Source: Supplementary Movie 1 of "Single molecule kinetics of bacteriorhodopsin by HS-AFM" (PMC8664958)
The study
The authors use high-speed atomic force microscopy (HS-AFM) coupled to a green 520 nm laser to follow shape changes of single bacteriorhodopsin molecules, a light-driven proton pump that forms trimers packed in a lattice in native purple membranes from Halobacterium salinarum.

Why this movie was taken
It is an early experiment on membrane sidedness. Membranes carrying the D96N mutant, which has a slowed reaction cycle, were adsorbed densely on mica in buffer so that patches lying opposite ways up sit side by side. The authors label the left patch cytoplasmic and the right patch extracellular. There is no fluorescence: the image is surface topography (brighter normally means higher). The bar below the movie is black for dark periods and green for periods of laser light. The two corner insets are correlation averages of the cytoplasmic and extracellular surfaces; which inset is which is not marked in the frames. 1 frame per second, clock printed from 0 to 124 s; scale bar 20 nm.

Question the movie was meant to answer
Does the surface topography of either patch differ between dark and light periods, and if so, on which patch and when?

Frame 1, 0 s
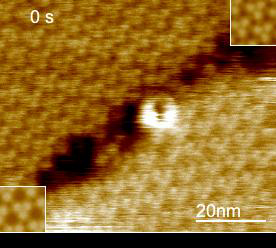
Two purple-membrane patches lie opposite ways up on mica, so the tip meets the cytoplasmic ends of bacteriorhodopsin on the left patch and the extracellular ends on the right. Each molecule is a bundle of seven helices around a retinal; three make a trimer, and trimers and lipids pack into a hexagonal crystal.

From other work, a green photon isomerises retinal from all-trans to 13-cis, the Schiff base passes its proton to D85 toward the outside, and D96 then reprotonates it from the cytoplasmic side. Cytoplasmic ends of helices, notably E and F, move outward during the cycle. In D96N the internal donor is missing, so reprotonation is slow and the open, M-like state lasts long enough for 1 s frames to catch. That predicts a light response mainly on the cytoplasmic patch.

The molecules are now in the dark, presumably in their resting, closed state: the bar is black and both patches show a repeating, nanometre-scale lattice, noisier on the right. A gap separates the crystals, with a tall, ring-like particle of unknown identity at its edge. The right patch reads higher, but this single frame cannot say whether sidedness, adsorption or image levelling is the cause. This is the baseline for the illuminated frames.

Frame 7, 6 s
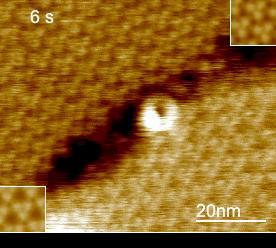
The bacteriorhodopsin molecules stay in the dark, and neither crystal changes its surface in a way that outlasts frame-to-frame noise. Both patches keep their repeating lattice under the black bar, which is what closed, resting trimers should show. It also means that six seconds of tip scanning alone do not remodel the packed molecules, so a later change tied to the green bar would be easier to credit to light.

The border is less stable. Small protrusions on the extracellular patch's edge, between the deepest part of the gap and the ring-like particle, shift from second to second; one stands out taller at 4 s, then is gone by 5 s, leaving the edge there lower and the gap wider at 6 s. Edge molecules have fewer neighbours holding them, and in other HS-AFM work trimers bind to and leave purple-membrane crystal edges. Probably something similar happens here, though loose lipid or protein pushed by the tip could look the same. The ring-like particle stays put.

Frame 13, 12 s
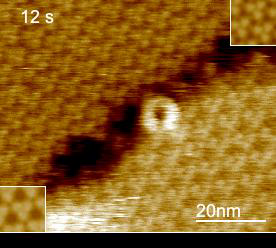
The bacteriorhodopsin molecules remain in the dark, and both crystals hold their surfaces through a second six-second stretch. The lattice on each side persists under the black bar, so the dark baseline now spans 12 s, and ordinary scanning variation has not produced anything resembling a lattice-wide shape change.

The activity is again at the border. The ring-like particle carries a tall, lopsided lobe until 8 s; from 9 s it is a more even ring around a central pit, and it stays that way. The neighbouring lattice does not change with it, which argues against a new tip shape, so probably the particle lost or rearranged material, perhaps under tip force. Light cannot be the cause. Along the extracellular patch's edge, a small protrusion beside the ring at 11 s is gone by 12 s, while another, farther along the edge, lasts from 10 to 12 s. This fits weakly held edge molecules coming and going, but their identity remains a guess.

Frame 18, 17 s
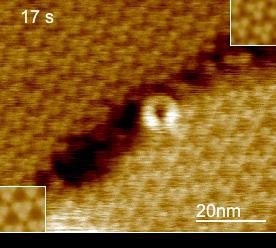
The bacteriorhodopsin molecules are still in the dark, and neither crystal changes its surface as a whole: the cytoplasmic and extracellular lattices both persist, taking the baseline to 17 s. The ring-like particle also keeps its central pit, so its earlier change looks like a lasting rearrangement.

Material keeps exchanging at the border. A protrusion roughly 3-4 nm across, close to the width of one bacteriorhodopsin, appears at the narrow end of the gap at 15 s, stays through 16 s and is fainter at 17 s. The extracellular edge bulges into the deepest part of the gap at 16 s, then drops back by 17 s. Beyond the ring, a short bar of material stands partly apart from the extracellular edge at 17 s. Lifetimes of one to a few seconds fit molecules held by too few neighbours, binding briefly and leaving or shifting, though tip-pushed lipid remains possible. Since this happens without light, later edge changes alone should not be read as photoresponses.

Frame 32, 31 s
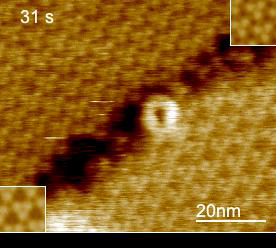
The bacteriorhodopsin molecules are still in the dark, and both crystals keep their lattices without a lasting change, so the baseline now reaches 31 s.

The extracellular crystal's edge, however, has partly rebuilt. Between the deepest part of the gap and the ring-like particle, a shelf of intermediate height lies open until about 22 s, begins filling by 24-26 s, and by 29-31 s approaches lattice height, advancing the edge a few nanometres. Molecules or trimers probably hop in and out of these sites too fast for 1 s frames, giving a blurred, low shelf, until enough neighbours hold them in place; lipid filling in is also possible. At the narrow end the opposite happens: the small protrusion is gone by 19 s and the gap lengthens, suggesting loss or transfer of material along the border.

Brief single-line streaks, on the extracellular patch at 29 s and the cytoplasmic edge at 31 s, are probably loose material or tip instability, not conformational change.

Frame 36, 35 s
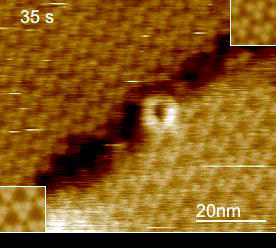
The bacteriorhodopsin molecules are still in the dark at 35 s, and both lattices persist beneath the noise, so neither crystal shows a lasting shape change.

The border keeps exchanging material, now on both sides. The cytoplasmic crystal fills a notch beside the deepest part of the gap at 32-33 s, and it reopens at 34 s. Opposite, the extracellular edge loses a bulge present at 31 s, leaving a low shelf, though sites nearer the ring stay largely filled. Beyond the ring, small islands in the gap last through 33 s, then fade at 34 s, leaving a cleaner trench by 35 s. Probably trimers or smaller units detach where few neighbours hold them, though lipid loss is possible.

Single-line streaks multiply at 34-35 s, mostly over the cytoplasmic patch. Freed material meeting the tip could cause them, as could unstable tip feedback. They span only one scan line and begin without light, so they are not evidence of helix opening.

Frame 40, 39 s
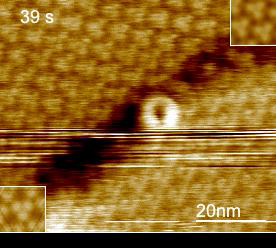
The bacteriorhodopsin crystal changes its cytoplasmic surface as a whole for the first time: through 38 s its lattice stays fine-grained, then within the 39 s frame broad, raised clusters stand out, spaced roughly 6-7 nm apart, about one trimer per lattice site. This is what light-driven outward movement of cytoplasmic helix ends, probably E and F, would produce across packed trimers, with D96N keeping many open together.

The bar is still black, so light is not yet confirmed. A band of scan-line disturbance crosses both patches; if the laser switched on during this frame and scanning ran toward the clusters, they would have been imaged in light. That timing is inferred, and the band itself is not molecular movement. A sharper tip is the main alternative, but the ring-like particle and the extracellular lattice outside the band show no comparable change. Persistence under the green bar and reversal in darkness would settle it.

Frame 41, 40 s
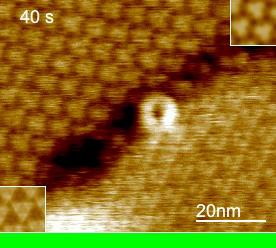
The bacteriorhodopsin molecules are now under the laser, and the cytoplasmic crystal holds the raised-cluster form: clusters stand apart across the whole patch, with deeper valleys between them than at 39 s. They now reach the patch's lower part, where the scan band interfered before. The 39 s lattice average was about halfway between the two forms, as expected if the light came on partway through that frame, though reversal in darkness is still needed.

From other work, the cytoplasmic side opens within about 1 ms of illumination [PMC2685002], far faster than a frame, and slow D96N reprotonation probably keeps most molecules there. In earlier HS-AFM work on D96N, activated molecules moved outward and met neighbours from adjacent trimers, so these clusters may be such regrouped triplets rather than the original trimers.

The extracellular crystal does not regroup. Its lattice contrast drops by about a fifth, but its apparent height drops in the same frame, so image levelling against the risen cytoplasmic patch explains this at least as well as a real movement. The ring keeps its pit, arguing against a sharper tip. Small changes along the gap resemble those in darkness.

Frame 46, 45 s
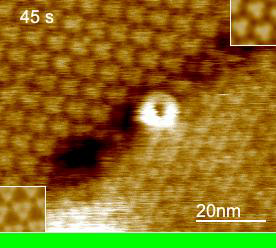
The bacteriorhodopsin molecules in the cytoplasmic crystal stay in their light-driven form through 45 s: the raised clusters and the valleys between them persist in every frame, with no clear further growth or relaxation. The response therefore reached its full extent within about a second and then levelled off, as expected if opening is fast and return is slow. Probably the laser re-excites molecules as they reset, holding a steady open population. Five seconds is too short to rule out that many simply have not yet closed, since D96N cycles can last seconds or longer.

The extracellular crystal keeps its fine-grained lattice without regrouping, so the one-sided response holds.

The ring-like particle thickens on one side at 44-45 s and its pit narrows. Cluster shape does not change with it, so it probably rearranged or gained material, as it changed in darkness before. At the gap's end, a pocket deepens at 42-43 s and refills at 44 s, resembling the dark-period edge exchange.

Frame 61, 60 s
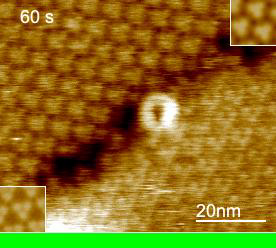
The bacteriorhodopsin molecules in the cytoplasmic crystal hold their light-driven form for another 15 s: the raised clusters and deep valleys persist to 60 s under the green bar, and the lattice average shows no measurable fading. In the paper's companion recordings of D96N, the clustered form fades in darkness with a time constant near 20 s, so a single round of excitation at 39-40 s should have lost more than half of its effect by now. The flat plateau therefore favours continual re-excitation holding a steady open population, though only darkness can show how fast these molecules close. The extracellular crystal stays fine-grained, with no regrouping.

The ring-like particle loses its thickened side by 48 s and its pit reopens, while the clusters keep their shape, again separating them from any tip change. The deepest part of the gap extends toward its narrow end by 50-52 s, then narrows by 55-60 s as low material fills its flanks. A pocket opens at the far end of the extracellular edge by 60 s. Probably edge molecules or lipids are redistributing, as they did in darkness.

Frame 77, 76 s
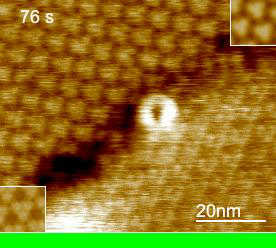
The bacteriorhodopsin molecules in the cytoplasmic crystal keep their light-driven form through 76 s, about 36 s under green light: the same raised clusters and valleys recur in each frame without fading or spreading. Probably the population stays in photosteady balance, with the laser reopening molecules about as fast as slow D96N reprotonation lets them close. The extracellular crystal remains fine-grained, so the response is still one-sided.

The border does change, but back and forth. At the gap's narrow end, low material beside the cytoplasmic crystal is gone by 68 s, so the deep trench reaches about 4 nm farther, somewhat less than one lattice site. The material is partly back at 72-74 s and missing again at 75-76 s. Probably a molecule, trimer or lipid keeps hopping in and out of a poorly held site. At the far end, the pocket seen at 60 s partly refills, and small islands stand at the extracellular edge by 76 s. Similar exchange occurred in darkness, so light need not drive it. The clusters deeper in the crystal stay in register, so the exchange is confined to the edge.

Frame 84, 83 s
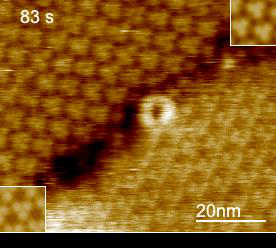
The bacteriorhodopsin molecules are back in darkness by 80 s, but the cytoplasmic crystal has not returned to its fine-grained resting surface. A few disturbed scan lines at the lower border of the 80 s frame resemble the 39 s band, so they probably mark the laser switching off. Raised clusters remain on the same lattice through 83 s, and the lattice average keeps roughly nine-tenths of its light-driven change. Closing is therefore slow, or has barely begun, while opening took about a second or less. This fits D96N, whose missing internal donor slows Schiff-base reprotonation and probably holds helices E and F outward. Because reversal has not been seen, light control is not yet confirmed.

At 83 s the clusters look lower, but the ring-like particle's rim thins and the extracellular lattice becomes clearer too, so a tip or levelling change probably adds to any closing.

The ring gains a tall lobe and detached fragment only at 81 s, probably loose material dragged by the tip. Beyond it, low edge material thins into a clearer trench by 83 s, resembling earlier border exchange.

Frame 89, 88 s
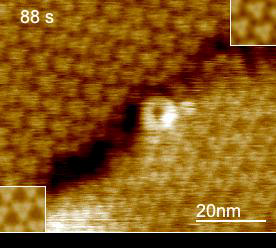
The bacteriorhodopsin molecules in the cytoplasmic crystal are beginning to close, but slowly and incompletely. After 8 s of darkness, clusters at one per lattice site still cover the patch, yet many are more broken into small lobes than at 83 s, and by 86-88 s the lattice average has lost about a quarter of its light-driven change. This is expected when each D96N molecule must wait for a proton to reach its Schiff base without the internal donor. The average fades steadily rather than in one jump, so brief tip variation is a weak explanation. The extracellular lattice looks a little clearer but shows no regrouping.

The ring-like particle gains a neighbour: a tall knob a few nanometres wide appears against it on the extracellular patch at 88 s, absent at 87 s. Probably loose material has lodged there.

The border keeps exchanging material in the dark. The deepest part of the gap is a compact hollow at 84-85 s, then lengthens toward its narrow end from 86 s, reaching farther by 88 s. At the far end, the small protrusion seen at 83 s is lost, and a notch separates edge material by 88 s.

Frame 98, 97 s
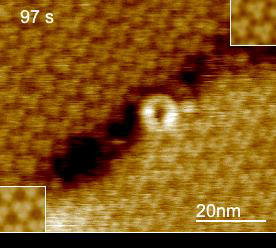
The bacteriorhodopsin molecules in the cytoplasmic crystal are now about halfway back, after 17 s of darkness. Clusters are still distinct at 90-92 s, when the lattice average keeps roughly 60% of its light-driven change; by 96-97 s it keeps just under half, the valleys are shallower and the surface is finer-grained. Clusters stay recognisable in places near the gap, so many molecules are probably still open. A blunter tip is unlikely to explain this, because the ring-like particle keeps a clear pit and the extracellular lattice stays fine. This supports light control: opening takes about a second or less, while closing takes many seconds, as expected when D96N molecules reprotonate one by one without their internal donor.

The border keeps rearranging. The hollow beside the ring extends toward the cytoplasmic edge by 94 s and stays that way, while the gap's narrow end refills from 91 s. The cytoplasmic edge recedes at 92 s, partly recovers, then recedes again at 97 s, probably through trimer or lipid exchange. The knob beside the ring stays in place.

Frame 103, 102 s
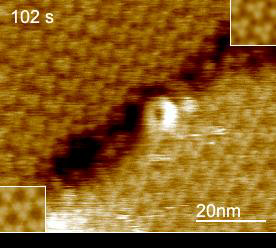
The bacteriorhodopsin molecules in the cytoplasmic crystal keep closing slowly. After 22 s of darkness the surface is finer-grained, with shallow valleys and few distinct raised clusters, but it is not yet the pre-light form: the lattice average still carries about a third of its light-driven change, down from nearly half at 97 s. Probably most molecules have reprotonated and drawn their cytoplasmic helix ends back in, while a sizeable minority stay open. The extracellular lattice shows no regrouping.

The border also changes. Beyond the ring-like particle, the gap opens into a continuous trench at 98 s, then partly refills from 99 s. A small island roughly the width of one molecule stands in it at 100 s, and again at 102 s. Probably edge trimers or lipid left and returned. The ring grows taller on its extracellular-patch side from 98-99 s, narrowing its pit, and the knob beside it becomes more distinct, perhaps by gaining loose material. Single-line streaks over the cytoplasmic patch at 98-100 s fit such material meeting the tip, not helix movement.

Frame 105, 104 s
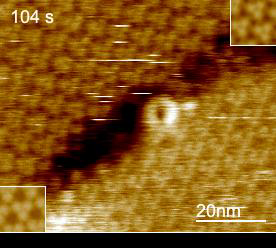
The bacteriorhodopsin molecules in the cytoplasmic crystal continue their slow recovery in the dark at 104 s. Rounded clusters look more separate in this frame than at 103 s, but the lattice average stays near a third of its light-driven change, within the scatter of the preceding seconds and far below the nearly half-complete change reached within one frame at 39 s. With the bar black, this is better read as frame-to-frame variation over a partly closed population than as renewed opening. Streaks over the patch, probably loose material meeting the tip, add to that variation. The extracellular pits look crisper too, without regrouping.

At the border, the low bridge between the deepest part of the gap and the hollow beside the ring-like particle lasts through 103 s and is gone at 104 s, joining them into one trench. A small island near it also disappears. Probably weakly held trimers or lipid left, as in earlier dark periods. The ring's tall side shrinks from 103 s and its pit clears, perhaps as loose material is shed.

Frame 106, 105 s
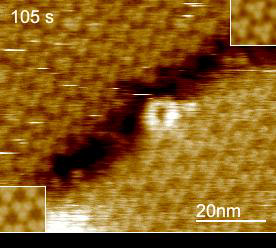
The bacteriorhodopsin molecules in the cytoplasmic crystal are still in the dark at 105 s and still partly recovered: scattered raised clusters stand on a finer-grained surface, and the lattice average keeps roughly a third of its light-driven change, about as in the preceding seconds. A mixture of closed molecules and slow, still-open ones would look like this. The extracellular crystal keeps its fine lattice.

The border exchanges material in both directions within this second. Low material again bridges the deepest part of the gap and the hollow beside the ring-like particle. On the ring's other flank, the cytoplasmic crystal's edge begins to sink where it faced the ring, and the gap beyond deepens into a more continuous trench. Probably trimers or lipid are hopping between poorly held edge sites, as before, without needing light.

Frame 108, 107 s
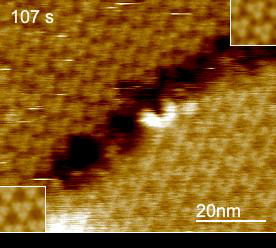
The ring-like particle breaks open: it is still closed at 105 s, but by 106 s it has lost the part of its rim facing the gap, and the remaining arc, on the extracellular-crystal side, persists at 107 s. A blunt or doubled tip would distort the neighbouring lattice too, and it does not, so this is probably real loss of material, perhaps one or more subunits or lipid pulled off by the tip where no neighbours supported the rim. It happens in darkness, so light is not the cause.

The cytoplasmic crystal loses edge material at the same place: the flank facing the missing rim, already sinking at 105 s, drops to near the gap floor at 106 s. The two losses may share a cause, such as one drag of the tip, or the receding edge may have left the rim unsupported.

Deeper in that crystal, the bacteriorhodopsin molecules keep a finer-grained surface under the black bar, with roughly a quarter of the light-driven change left. The extracellular lattice holds.

Elsewhere, the deepest part of the gap becomes a compact hollow by 107 s, and an extracellular protrusion helps separate it from the hollow near the particle.

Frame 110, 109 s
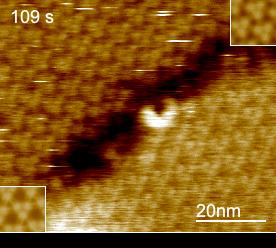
The bacteriorhodopsin molecules in the cytoplasmic crystal keep closing in the dark at 109 s. Some rounded clusters stand out a little more than at 107-108 s, but the lattice average stays near a quarter of its light-driven change, so this is frame-to-frame variation over a mostly closed population, with streaks adding noise, rather than renewed opening. The extracellular lattice looks slightly softer and does not regroup.

At the border, the bridge between the deepest part of the gap and the hollow beside the ring-like particle thins at 108 s and opens into a channel by 109 s, while material refills part of the cytoplasmic flank that had emptied beside the broken rim. Trimers or lipid are probably still redistributing. The particle's broken arc persists, supporting a lasting loss, and the neighbouring knob shrinks, probably as loose material leaves.

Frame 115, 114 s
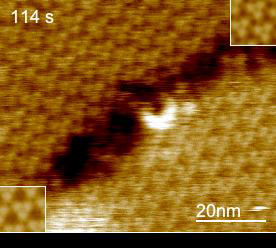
The bacteriorhodopsin molecules in the cytoplasmic crystal stay in the dark and approach their resting form: the surface is finer-grained from 111 to 114 s, and the lattice average keeps only about a fifth of its light-driven change. After 34 s of darkness, most molecules have probably reprotonated and closed. The single-line streaks over this patch also stop by 111 s, probably because loose material has cleared the tip. The extracellular crystal keeps its lattice, with clearer pits by 114 s but no regrouping.

The extracellular edge loses material in steps. Its protrusion beside the deepest part of the gap is attached at 110 s, stands as a small separate island at 112 s, and is gone by 113 s, leaving a low shelf. Probably a molecule or trimer lost its last neighbours and left. Beside the broken ring, the cytoplasmic flank that refilled at 109 s is empty again from 110 s. Farther along, low material partly refills the trench by 114 s. The arc persists, while the knob beside it regrows from 110 s, probably by recapturing loose material.

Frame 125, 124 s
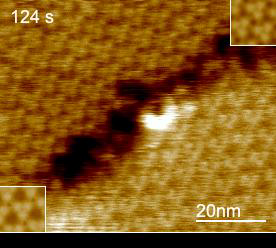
The bacteriorhodopsin molecules in the cytoplasmic crystal come close to their starting form by the end: the fine-grained surface persists through 124 s, 44 s into darkness, and the lattice average keeps only about a tenth of its light-driven change. The extracellular lattice holds without regrouping. Across the movie, then, only the cytoplasmic patch changes as a whole: it opens within about a second at 39-40 s, stays open in light, and closes gradually in darkness, roughly halfway by 96 s, with a time constant near 20 s. This fits fast helix movement and slow D96N reprotonation, though there is only one light cycle here.

The border still exchanges material. Beyond the broken ring, a deep hollow is open at 116 s, begins filling by 119 s, and by 121 s holds an island about 5 nm wide, close to a trimer, which stays beside the extracellular edge. Probably a trimer found enough neighbours to remain, though lipid is possible. The cytoplasmic flank facing the broken rim stays empty, and the deepest part of the gap widens toward the ring by 124 s. The ring's arc persists without reclosing.

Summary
Bacteriorhodopsin uses light to isomerise retinal and move a proton outward. From other work, helix ends on the cytoplasmic side swing out during this cycle, within about 1 ms [PMC2685002], and D96N prolongs the open state because Schiff-base reprotonation is slow. In the dark until 38 s, both crystals kept fine lattices. At 39-40 s the cytoplasmic crystal changed as a whole into raised clusters, about one per trimer-spaced lattice site, and it held that form without fading until the light went off at 80 s. Probably the laser reopened molecules as fast as they closed.

In darkness the clusters faded gradually, with a time constant near 20 s: about half of the change remained at 96 s, a third at 102 s and a tenth at 124 s. The extracellular crystal never regrouped. Throughout, material came and went at the crystal borders. A ring-like particle gained a knob at 88 s and broke open at 106 s, as the facing cytoplasmic edge also lost material.

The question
Yes: the cytoplasmic (left) patch differs between dark and light. Its lattice is fine-grained through 38 s, clustered from 39-40 s through the rest of the light period, and nearly fine-grained again at 124 s. The upper-right inset follows the same course, so it is the cytoplasmic average. The lower-left inset barely changes, matching the extracellular patch. That patch's contrast falls by about a fifth when the light comes on, but its apparent height falls too, so levelling is a likely cause and small real movements cannot be excluded.

The movie answers clearly which side responds and that the change largely reverses. Onset appears one frame before the green bar because the light probably came on partway through the 39 s frame, at its band of disturbed scan lines. There is one light cycle here, but in a companion recording D96N responds to each of five illuminations and recovers similarly slowly.

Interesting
1. Opening takes about a second or less, but closing takes about 20 s. Reprotonation could be limited by proton supply, or open neighbours could hold one another open. I am confident of the slow closing, but nothing here tests cooperativity. Scoring each lattice site over repeated light cycles, at different pH and with azide, which speeds D96N recovery [PMC3760879], would test this.

2. Edge material exchanges in darkness and light, including an island about 5 nm wide that stays from 121 s. This could be trimers binding and leaving according to neighbour number. I am confident of the exchange, but not whether it is protein or lipid. Faster imaging, lower force and dwell times sorted by neighbour number would help.

3. The ring-like particle rearranges at 9 s and loses rim material at 106 s, just as the cytoplasmic edge facing that rim empties over 105-106 s. It may be a protein assembly or a lipid-protein fragment; its identity is unknown, and tip damage to both is likely. Varying force, imaging without laser and mass spectrometry of the membranes could test this.

